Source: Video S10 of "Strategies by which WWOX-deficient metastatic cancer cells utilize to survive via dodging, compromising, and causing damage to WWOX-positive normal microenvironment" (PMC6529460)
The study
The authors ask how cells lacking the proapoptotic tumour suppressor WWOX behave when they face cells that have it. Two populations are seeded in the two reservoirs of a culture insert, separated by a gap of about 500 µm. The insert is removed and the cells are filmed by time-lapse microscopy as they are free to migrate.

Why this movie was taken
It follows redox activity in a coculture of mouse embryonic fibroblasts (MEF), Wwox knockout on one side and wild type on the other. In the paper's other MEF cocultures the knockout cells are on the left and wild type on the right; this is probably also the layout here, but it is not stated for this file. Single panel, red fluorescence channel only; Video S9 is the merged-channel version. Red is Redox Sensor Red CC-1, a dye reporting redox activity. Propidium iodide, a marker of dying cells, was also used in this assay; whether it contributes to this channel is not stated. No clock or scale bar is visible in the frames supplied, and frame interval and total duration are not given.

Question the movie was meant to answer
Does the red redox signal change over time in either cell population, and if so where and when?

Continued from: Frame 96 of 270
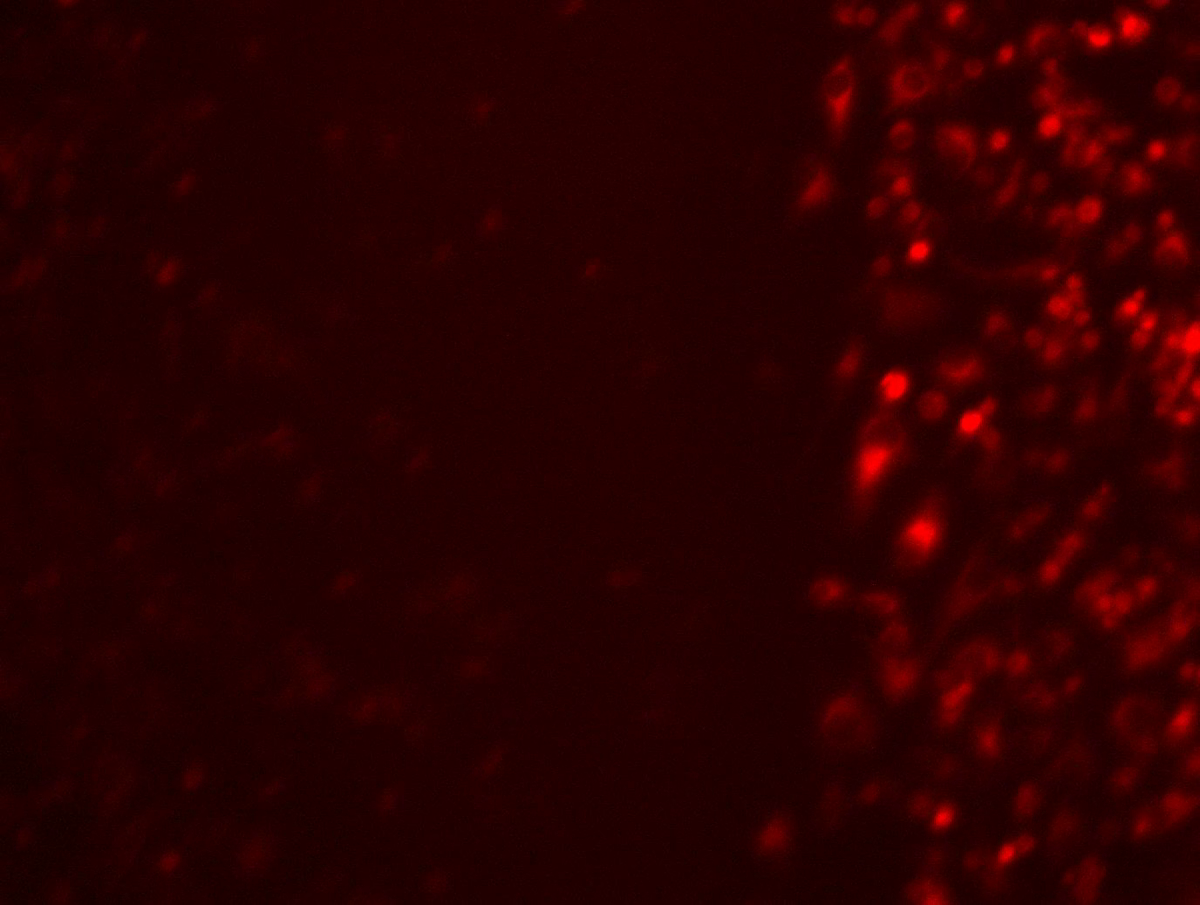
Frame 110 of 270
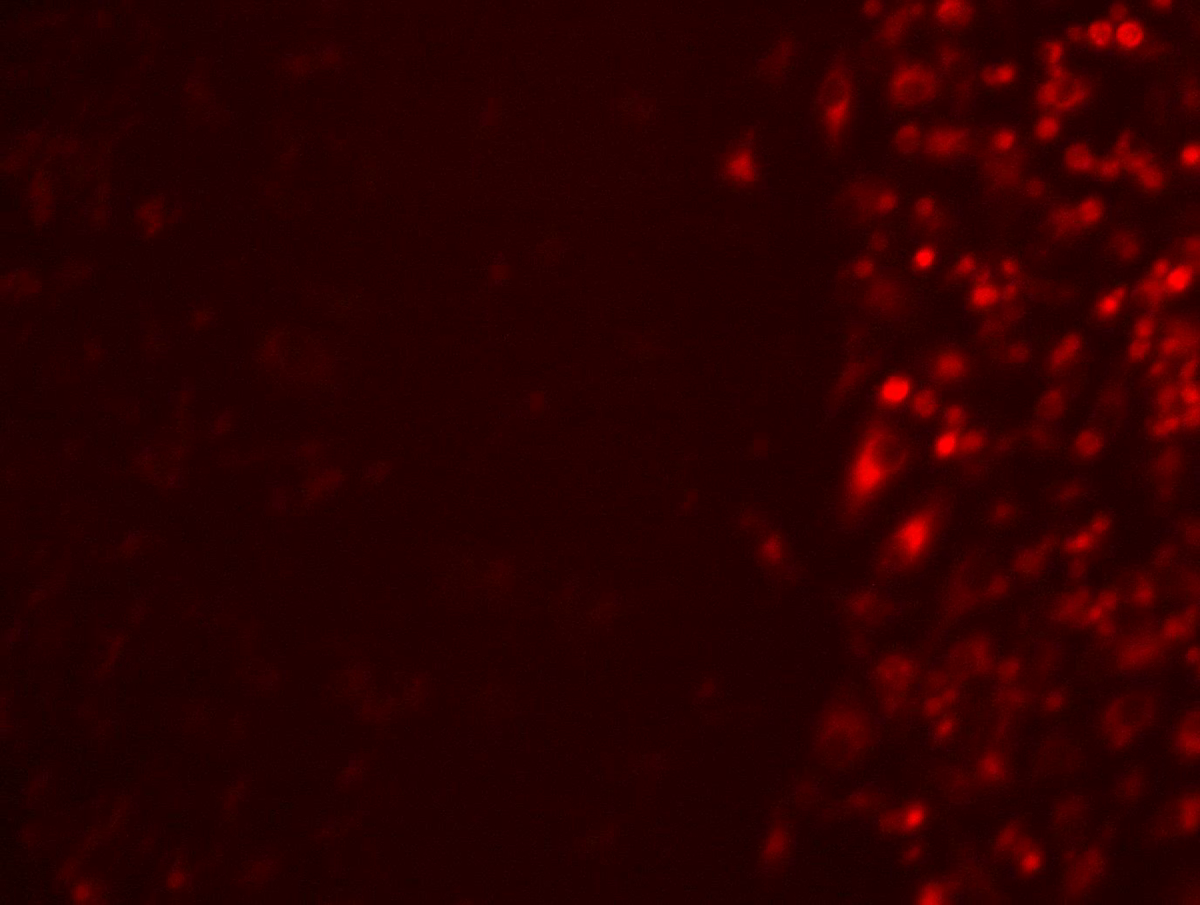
The probable wild-type front is sending out individual cells while its overall redox signal stays roughly level. A labelled cell at the upper margin barely moves at first, then crawls quickly into the gap, becoming compact and brighter as it goes. That gain could be concentrated dye as the cell contracts rather than new oxidation.

Lower down, the two daughters of the recent division separate and respread. One leaves early, stretches into a slender migrating cell and dims, then its label gathers near the nucleus; the other stays at the margin, flattens and weakens. Shared and thinned dye explains both losses without any reduction of the sensor.

The bright pair holds position. In its upper cell, label is gathered at the outward pole beside a clearly dark nucleus, again pointing to cytoplasmic organelles.

Faint cells, probably knockout, lie close to these wild-type explorers, and transmitted light shows long branched cells among them in direct contact with the margin. None clearly brightens, and neither do the margin cells they touch, so contact as well as proximity triggers no evident redox response at this scale.

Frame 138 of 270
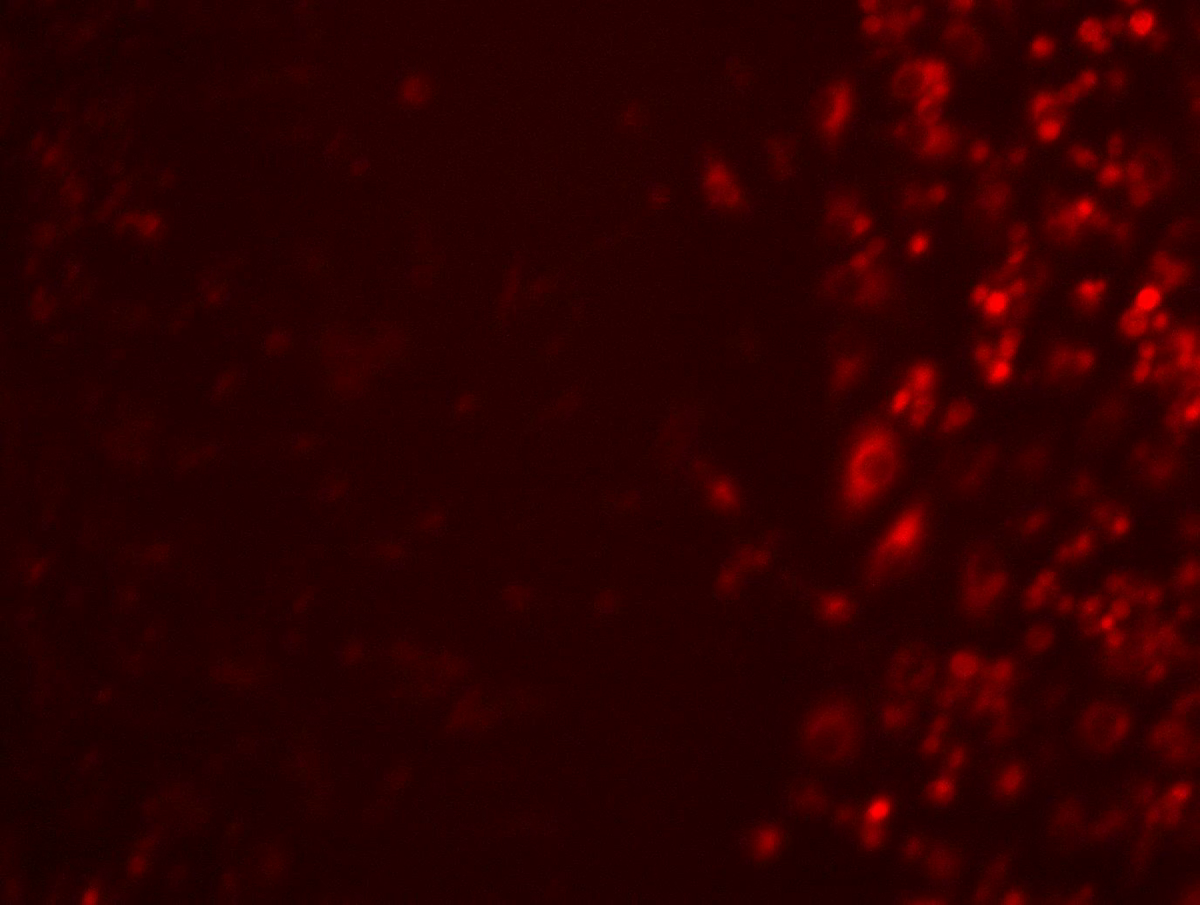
The probable wild-type cells are mostly reshaping and regrouping, with no sheet-wide rise in redox signal; it sags slightly. The upper explorer first climbs along the front, then turns back and ends slightly farther into the gap. Lower down, the two daughters of the recent division stretch end to end, so their labelled tails briefly look like one linking process. Transmitted light shows two separate spindle cells. The outer daughter's label later gathers at its body, and the new patches between them belong to other cells, a spindle-shaped cell and a round one that arrive from the gap and are probably knockout.

Above the bright pair, a rounded bright cell shrinks, dims and joins its neighbours. It blebs as it does so in transmitted light, ending as a knot of compact, dark bodies, which fits apoptotic condensation. Another group of such bodies travels deeper into the sheet together, probably carried or engulfed by a spread cell. Just below, label in the upper bright-pair cell spreads back around its nucleus.

Among the probable knockout cells, signal becomes slightly clearer late, and one compact cell appears in the upper gap. It may have rounded, concentrating its dye. It lies far from the opposing front, so contact is an unlikely trigger.

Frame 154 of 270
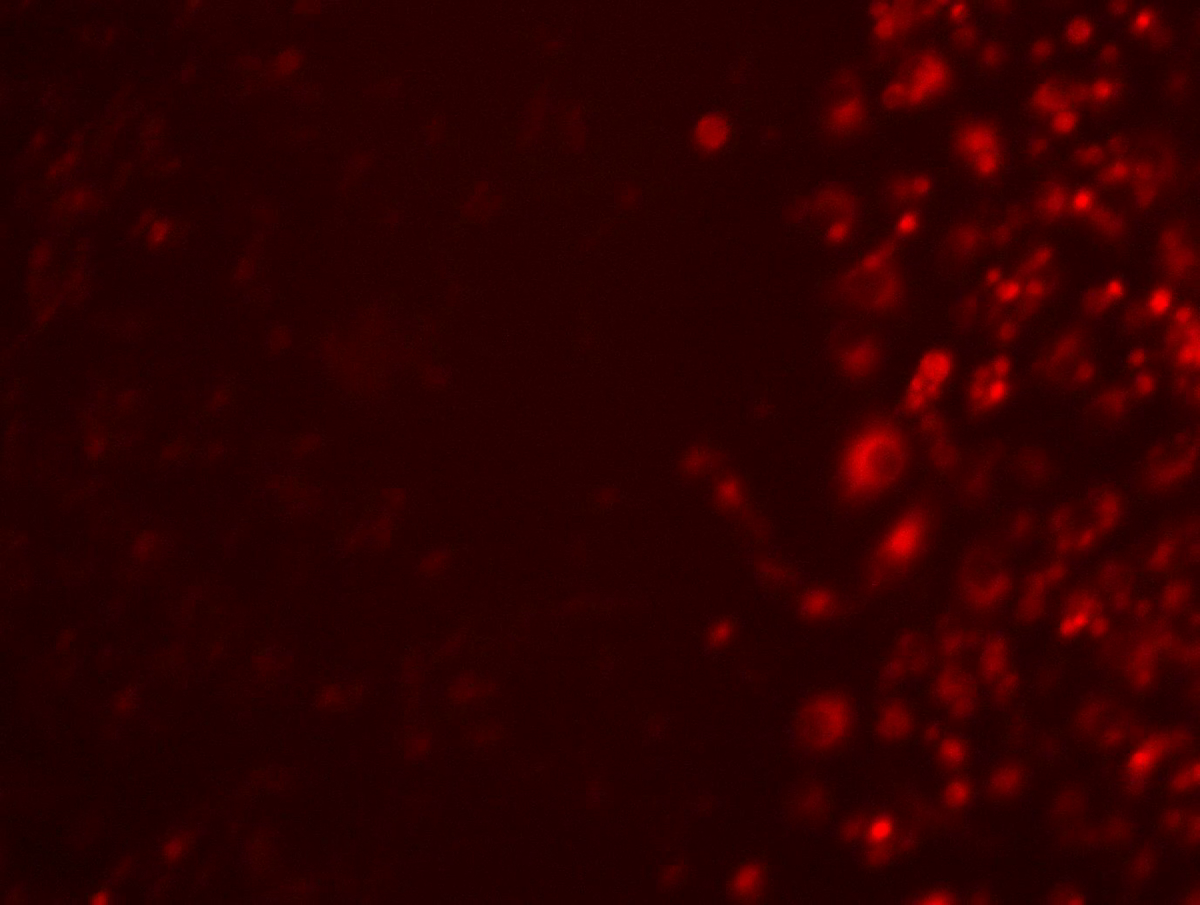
The probable wild-type cells are contracting and repositioning individually, without a clear sheet-wide redox rise. The upper explorer climbs, then turns back late and becomes a smooth, round disc. Mitotic rounding or loss of adhesion could explain this; it has not divided. Just above the bright pair, a spread cell with several compact, dark bodies attached stretches, then abruptly rounds into a bright sphere at the end. The bodies stay with it, so they are probably dying cells or fragments being carried or engulfed, and the brightening is mostly crowding of existing dye.

Lower on the front, the outer daughter barely moves. The second patch ahead of it is a rounded neighbour pressed against its tip, and the apparent linking process is a third cell passing between the daughters. The patch beside them moves off as a slender cell that rounds up; its spindle shape and arrival from the gap suggest a knockout cell, and its label brightens as it rounds.

Across the gap, the compact, probable knockout cell retreats toward its own population and dims. Its earlier signal was therefore not the start of a lasting redox rise in that cell.

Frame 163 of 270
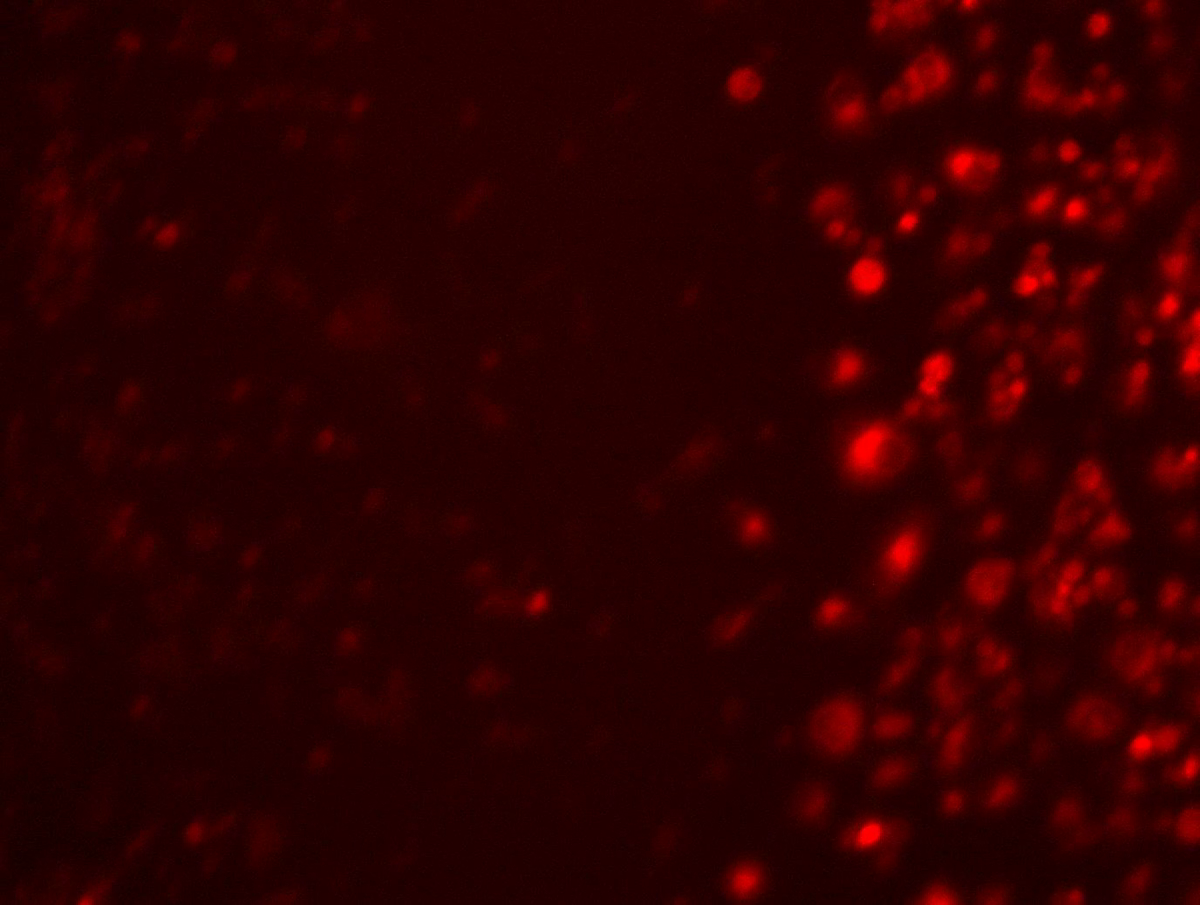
Rounding at the wild-type margin and a rapid retreat through the gap stand out now. Above the bright pair, a spread cell with label around a dark nucleus keeps that shape for most of the interval, then abruptly becomes a compact, bright sphere. Such a fast contraction mainly concentrates existing dye. Its smooth outline in transmitted light favours mitotic entry, though loss of adhesion is possible. The upper disc-shaped explorer stays round and undivided, moving back toward the margin late, with crawling spindle cells pressed against it that may be displacing it.

Lower down, the rounded cell that had moved away, probably knockout, travels rapidly past mid-gap toward the knockout side. It lies against the end of a long spindle cell that shortens in the same direction, so it may be towed rather than crawling. It keeps its signal without a convincing gain. The outer daughter draws slightly back and shortens but remains near the wild-type front, and the marginal daughter stays put; they are now clearly separate cells.

In the upper bright-pair cell, label again shifts outward around the nucleus. Many small signals sharpen together on both sides late in the interval, so a recording or focus change probably contributes to that.

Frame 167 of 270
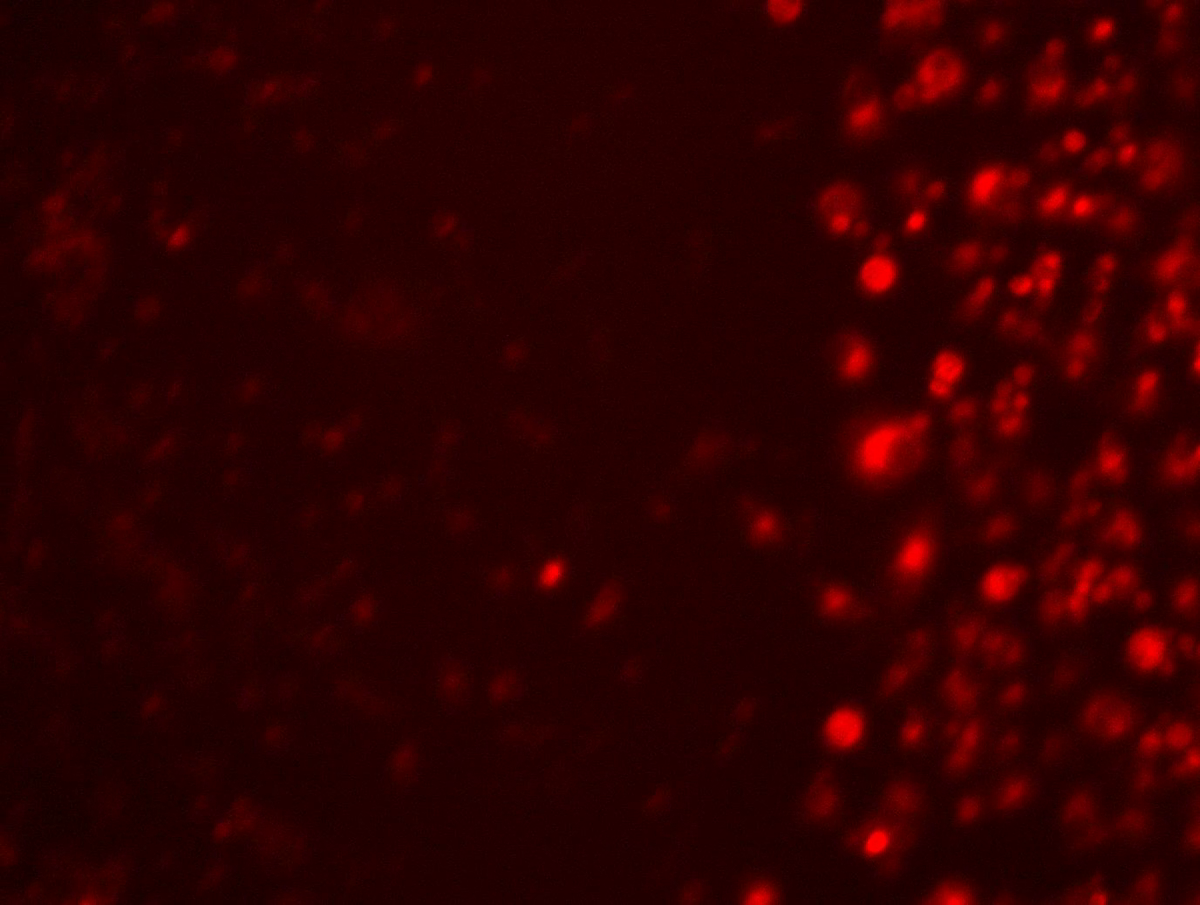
Probable wild-type cells are rounding one after another at and behind the margin. A broad, diffuse cell low on the margin abruptly becomes a small bright sphere late in the interval, another deeper in the sheet follows at the end, and a third contracts more gradually. All are smooth in transmitted light, which fits mitotic rounding, but none divides yet. The sphere above the bright pair persists, while the upper explorer stays round and moves rapidly along the front, apparently weakly attached and jostled by spindle cells.

In the gap, a moderately labelled cell that had been beside the marginal daughter moves rapidly past mid-gap and ends near the first traveller. It is a different cell from the outer daughter, which stays close to the wild-type front throughout. Its branched, textured shape suggests a knockout cell retreating after contact, although its label is stronger than most. In the same group's later study, knockout MEFs facing wild-type cells also turned back (PMC8211909). The first traveller has nearly stalled and becomes compact, rough-edged and brighter, probably by condensation. Other faint knockout cells nearby show no convincing individual redox rise.

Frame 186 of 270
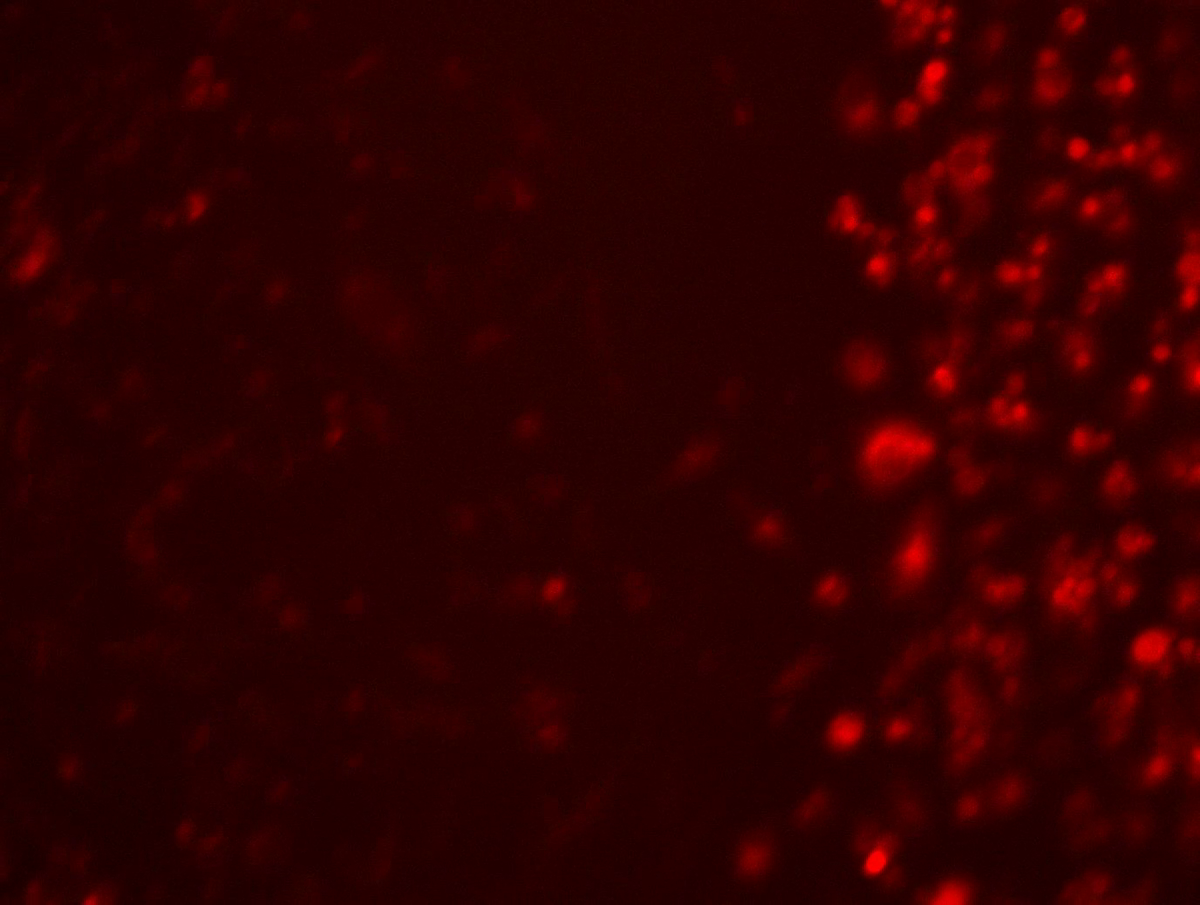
Rounded wild-type cells (probable genotype) now meet different fates while the sheet's redox signal stays roughly level. A round cell deep in the sheet clefts late, then flattens and dims: transmitted light shows lobed daughters spreading side by side, so it divides. The sphere above the bright pair holds its outline for about half the interval, then abruptly gives way to a smaller, dimmer body. In transmitted light it erupts into blebs and stays a shrunken cluster, so death, perhaps during a failed mitosis, is more probable than respreading. The low-margin sphere and another deeper in the sheet persist. Just behind the bright pair, a rounded cell breaks into several bright lobes, then respreads and dims with compact bodies still on it, probably a further division.

The upper bright-pair cell keeps its place as label spreads from one pole around its dark nucleus.

In the gap, the first traveller stays almost still and finally dims, while the second moves away and becomes diffuse. Deep on the knockout side, diffuse label gathers into a brighter cluster late, far from the opposing front; it is a heap of compact, dark bodies, so condensation of dying cells is the likelier cause than a response to contact.

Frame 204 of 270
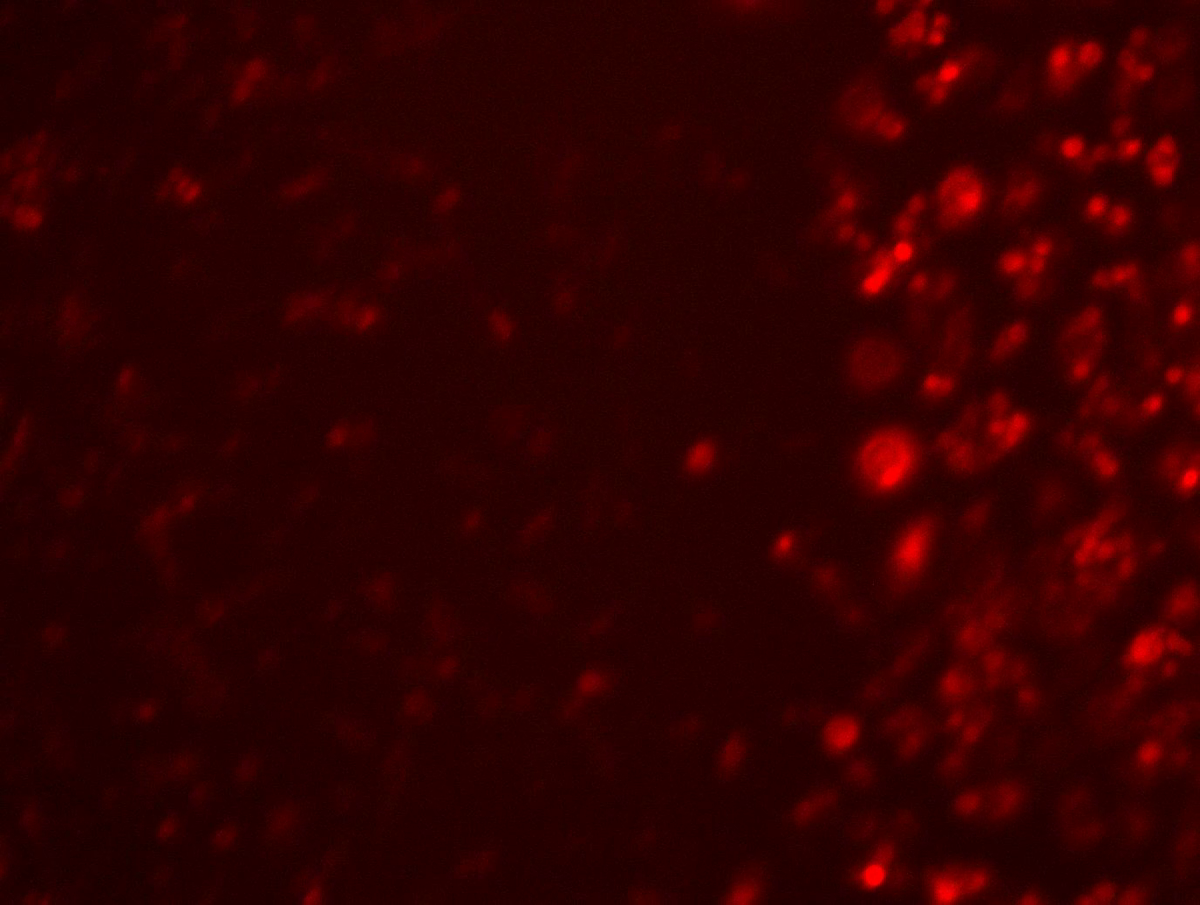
Two labelled cells in the gap near the wild-type front now collapse, each at its own time. One, a broad spread cell whose genotype is uncertain, narrows and becomes a bright, rough body; in transmitted light it blebs and stays shrunken. The other is the outer daughter of the early division, which contracts more suddenly into a small, dark body. Both look like dying cells, so their brightening probably reflects condensed dye, with propidium iodide uptake not excluded.

The upper cell of the bright pair draws its label in from a lobed profile to a disc by mid-interval, still with a darker centre; its partner stays elongated. Transmitted light shows it still flattened, with dark debris lying on it, so it has not fully rounded. Behind it, two labelled clusters come to outline one dark-centred profile, consistent with organelles or vesicles around a nucleus.

The deep disc loses its round outline, while the low-margin one persists. A smooth, dim profile above the pair fades while staying spread in transmitted light, so dye thinning is more likely than detachment.

Late, several probable knockout signals look clearer, many of them compact bodies. Across that side the brightest signals hold or gain slightly, so a modest rise is emerging there.

